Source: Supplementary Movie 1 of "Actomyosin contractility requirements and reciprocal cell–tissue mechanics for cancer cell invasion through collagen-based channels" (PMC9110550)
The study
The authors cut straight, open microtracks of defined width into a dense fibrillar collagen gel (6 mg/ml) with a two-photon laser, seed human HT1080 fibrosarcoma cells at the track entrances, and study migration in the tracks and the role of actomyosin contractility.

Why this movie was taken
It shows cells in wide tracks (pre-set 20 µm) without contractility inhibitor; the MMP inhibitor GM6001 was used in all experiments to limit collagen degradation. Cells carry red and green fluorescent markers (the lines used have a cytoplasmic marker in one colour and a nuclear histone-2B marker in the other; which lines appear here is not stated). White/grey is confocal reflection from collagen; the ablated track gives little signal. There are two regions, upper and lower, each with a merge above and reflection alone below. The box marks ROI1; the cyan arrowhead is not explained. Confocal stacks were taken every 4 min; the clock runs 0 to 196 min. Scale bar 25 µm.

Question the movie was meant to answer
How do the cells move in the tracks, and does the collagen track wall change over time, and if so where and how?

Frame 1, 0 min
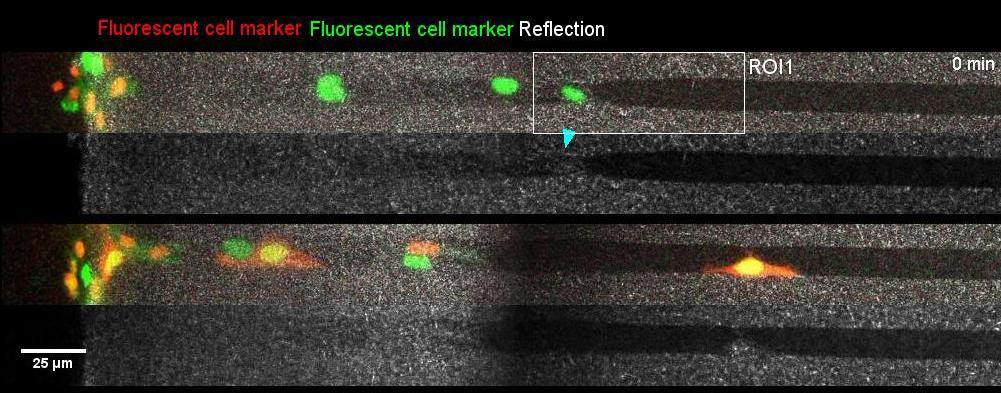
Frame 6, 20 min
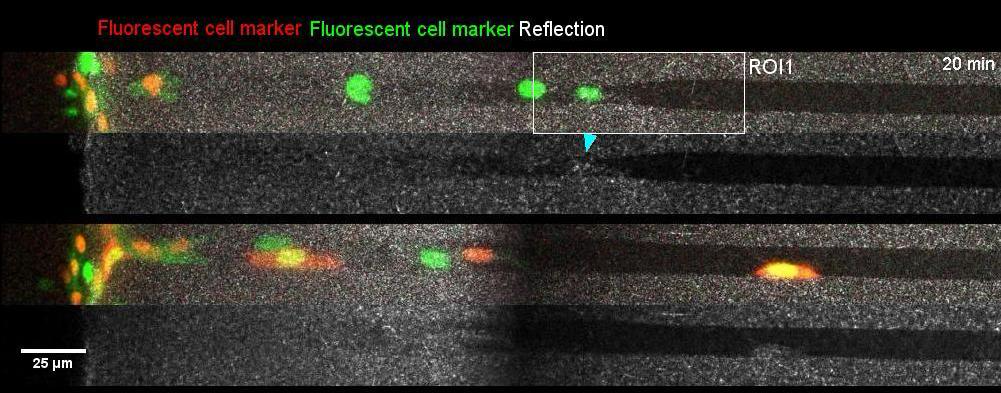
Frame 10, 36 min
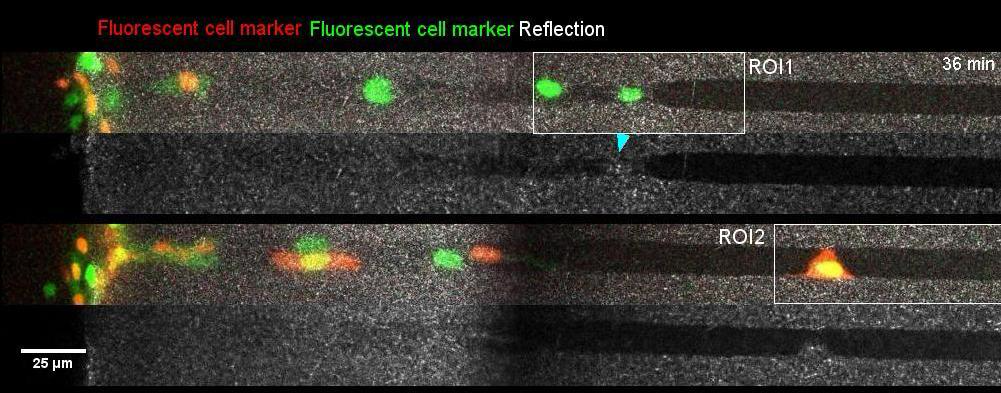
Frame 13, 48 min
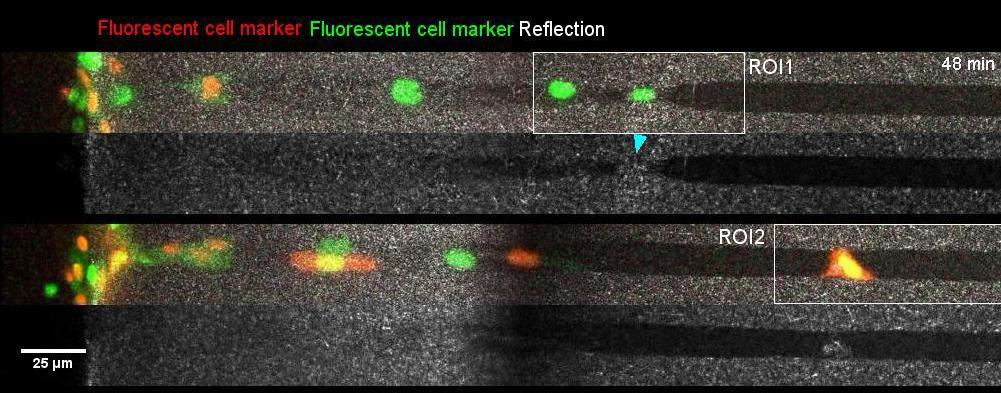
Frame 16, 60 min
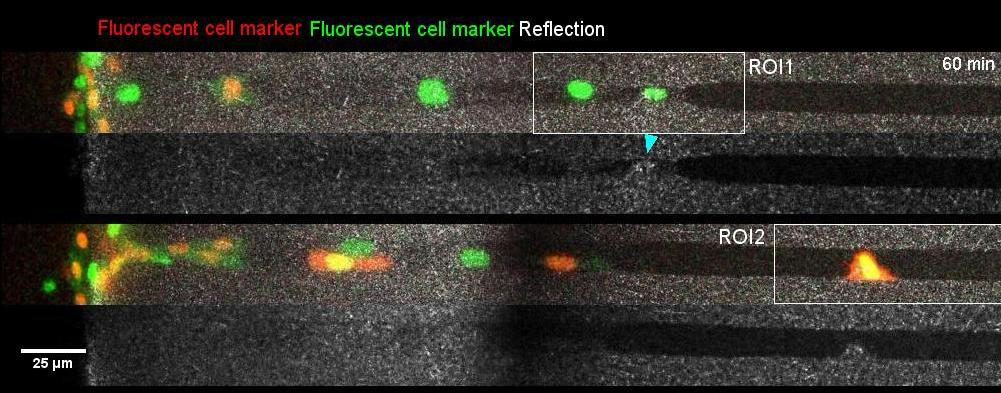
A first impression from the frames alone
Cells in a wide, open track pull the walls in and carry a travelling constriction instead of using the free space. In the frames, the open lumen ahead of the cells stays wide and straight, but at the cells collagen bends inward and brightens, and the narrowing moves with each cell over tens of micrometres. With MMPs inhibited and open space available, pulling the walls in is not needed to make room. Inference: cells make a wide track fit their own size, gaining contact on several sides at the cost of having to pass through the narrowing. Integrin and myosin II involvement is expected from other work but is not visible here.

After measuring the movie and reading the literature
Cancer cells pull wide collagen tunnels narrower
Cancer cells crawling through a collagen tunnel wider than themselves can pull both walls inward as they pass; the movie shows this clearly for the two leading cells, and it is already a headline result of the source paper.

Two tests the claim needs cannot be run here: there is no time-lapse of a cell-free track, and no inhibitor movie that resolves the walls. The cause must come from the paper.

What is seen: ahead of the cells the lumen is steady at about 30 px. A narrowing of the lumen travels with 3 of the 4 cells the reader named; the fourth enters a track already narrowed. A stricter test asked whether gel away from the wall edge moves inward as a cell arrives. It does at 2 of 5 cells, the two leaders, by up to 4.9 px and 3.6 px summed over both walls. It does not at every position: the lower leader shows no net pull at two of six. After the lower leader has passed, the gel moves back; after the upper leader, it does not.

What went against the reading: the second and third cells of the upper track added no clear net pull. The lower follower has a bulge on one wall by edge position, but the gel below it did not move inward at any of five positions, so the bulge may be light reflected by the cell. Matching is weak near the upper entrance and static labels hide motion in some windows, so these negatives are soft. The apparent closure of the upper track in Movie 1 is not real closure: a selected, stabilised plane shows it narrowed to about half. Movie 1's scale bar also appears about two-fold too small.

For the two leaders, contractile pulling on both walls is the best explanation, about 90%. The paper reports that wide walls are not deformed with Y-27632, in one experiment. Myosin and integrins are not tested in these cells. That cells narrow the track in order to fit it is inference; the fast follower on one wall left most of the lumen open, so contact on several sides is not needed to move.

None of this is new. The source paper's abstract, results, graphic abstract and deformation figure report, measure and interpret it, with kymographs from the two regions boxed in this very movie. All six figure files and the supplement were checked. Other papers opened treat strain, nuclear force or tunnels built narrow. The finding should be scored low because the source already reports it.

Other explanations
1) Track tilt or single-plane reflection: explains missing lumen near the entrance and exaggerated closure; does not explain bands moving with the cells, nor inward displacement at the leaders. About 5% as whole cause.
2) Cell reflection read as collagen: explains zero widths and bright spots at nuclei and may explain much of the lower follower's bulge, where gel did not move inward. About 3% as whole cause for leaders, about 50% for the follower.
3) Gel relaxation or drift: lumen ahead is constant within about 1 px; far columns x=950 total 1.1 and 1.0 px inward. About 1%.
4) Earlier remodelling: explains upper persistence and why following cells show no new pull; cannot make a reversible constriction at the lower leader. About 1% as whole cause for leaders; likely for followers.

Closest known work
Nearest: PMC9110550 (source, opened): same cells, movie, measurement, interpretation and ROCK test; nothing essential is left as new.
PMC10729874 (opened, passages): MDA-MB-231 in collagen microtracks; confinement increases matrix strain through larger vinculin-containing adhesions (citing Mosier 2019); no travelling narrowing in passages read.
PMC11338266 (opened, passages): compliant hydrogel channels, forces on the nucleus; the constriction is built in.
PMC12022946 (opened, passages): deformable GelMA tunnels and a traction model; no inward narrowing in passages read.
PMC10753497 (opened, passages): same group's collagen cleft; MMP-independent jamming; no inward pulling in passages read.
PMC4499882 (abstract only): collective pulling in collagen without a track.

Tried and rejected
First displacement script failed; replaced in a check, whose windows touch the wall edge and, at x=620-680 upper gel, the moving cyan arrowheads; values there rejected and the test repeated on merge-panel gel-only windows. There, static label text biases some windows to zero. The earlier draft's claim of a one-sided gel bulge at the lower follower was withdrawn as gel displacement after a check. Movie 2 half-level widths were noisy (tracking dots), used only for scale. Lower-track widths at x<690 rejected (shadow). Movies 3 and 4 rejected for walls. Seven searches found no independent report of travelling inward narrowing.

